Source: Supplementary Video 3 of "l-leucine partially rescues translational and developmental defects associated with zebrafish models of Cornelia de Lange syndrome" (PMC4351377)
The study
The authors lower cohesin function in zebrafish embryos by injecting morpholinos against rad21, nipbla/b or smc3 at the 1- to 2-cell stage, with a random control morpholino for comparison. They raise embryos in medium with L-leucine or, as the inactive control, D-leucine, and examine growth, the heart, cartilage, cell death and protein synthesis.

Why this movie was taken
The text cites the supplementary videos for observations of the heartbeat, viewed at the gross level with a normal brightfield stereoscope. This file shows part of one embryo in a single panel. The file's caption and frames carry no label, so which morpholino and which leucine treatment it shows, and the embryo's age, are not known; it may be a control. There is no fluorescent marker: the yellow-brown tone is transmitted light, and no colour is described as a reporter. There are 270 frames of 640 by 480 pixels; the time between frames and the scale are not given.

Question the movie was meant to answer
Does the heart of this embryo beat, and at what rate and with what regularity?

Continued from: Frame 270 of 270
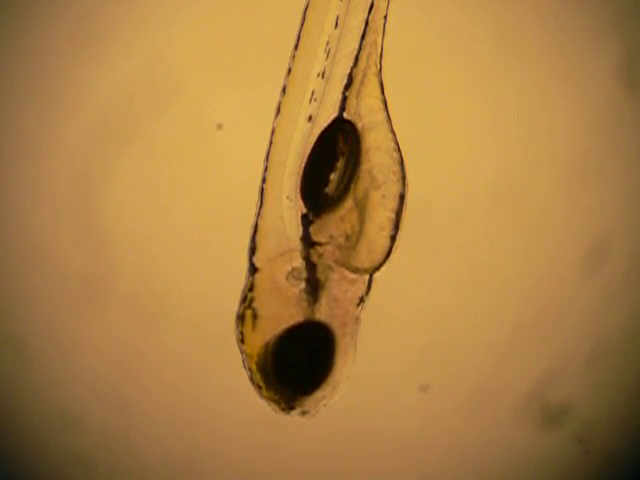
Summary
This zebrafish larva's heart beats steadily from frame 1 to frame 270. Venous blood fills the atrium, which reddens as a band along the yolk's front border; within about two frames that blood moves into the ventricle beside the ventral wall, which stays red for about half the cycle and then empties. The two chambers alternate, so lighting flicker, which changes the whole field together, cannot be the cause. The chambers are named from this order and their usual places. Averaged over all beats, the tissue just headward of the ventricle reddens faintly as the ventricle pales, as blood leaving for the gills would make it. The larva stays at rest, shifting only with specks in the medium, and has a gas-filled swim bladder, pigmented eye, remaining yolk and no gross pericardial swelling. Cohesin loss can alter the heart: in other work, loss of both zebrafish Nipbl proteins disturbs heart looping (PMC3201913). This larva's treatment is unknown.

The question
Yes, the heart beats, and regularly. There are 23 ventricular fillings, the first starting near frame 5 and the last near frame 263. The mean cycle is 11.7 frames, with a standard deviation of about 0.4 frame and single intervals of 10.7 to 12.3; timing limited to whole frames probably accounts for much of that spread. The first and second halves have the same rate. Each atrial filling is followed by one ventricular filling, with no pause, dropped beat or sign of block. The rate per minute depends on the frame interval, which is not given: it would be about 154 beats per minute at 30 frames per second, 128 at 25, or 77 at 15. The first two lie within the 120 to 180 quoted for zebrafish (PMC8533103). Four of the paper's heart movies that differ in length have 210, 270, 300 and 330 frames, whole seconds at 30 frames per second, which hints at that speed but does not prove it. The movie cannot show how strongly the heart contracts or how much blood it moves.

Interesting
The paper's Supplementary Video 1 is frame for frame the same recording as this one, and Videos 2 and 4 are also identical to each other. I am sure of the match, but not why; a file may have been uploaded twice or cited twice on purpose. Any comparison between these pairs would compare an animal with itself. The authors' original files would settle it.

The larvae in Videos 2, 4, 5 and 7 have a grossly swollen pericardium and this one does not. It may be a control or a mildly affected animal; the appearance suggests this but is not a label. In Video 5 the swollen heart has a cycle of about 10.7 frames, close to the one here, so if both were filmed at the same speed, swelling there does not come with a slow beat. Its effect may lie in pumping strength instead. Ejection fraction and blood flow in the trunk would test it.

The larva has a probably inflated swim bladder while considerable yolk seems to remain. An inflated bladder and a largely depleted yolk are both used as signs of readiness to feed (PMC11889207), so this could mean slow yolk use or ordinary variation. I am fairly sure of the swim bladder, less so of how much of the belly is yolk. Timed yolk measurements with staged controls would test it.

The larva makes no clear trunk or jaw movement. I am confident of the stillness, but anaesthesia, rest or weak neuromuscular function could explain it. It matters because tricaine can depress cardiac function in larvae (PMC13604212), so the rate here may not be the unanaesthetised one. Anaesthetic records and touch-response tests after washout would separate these.

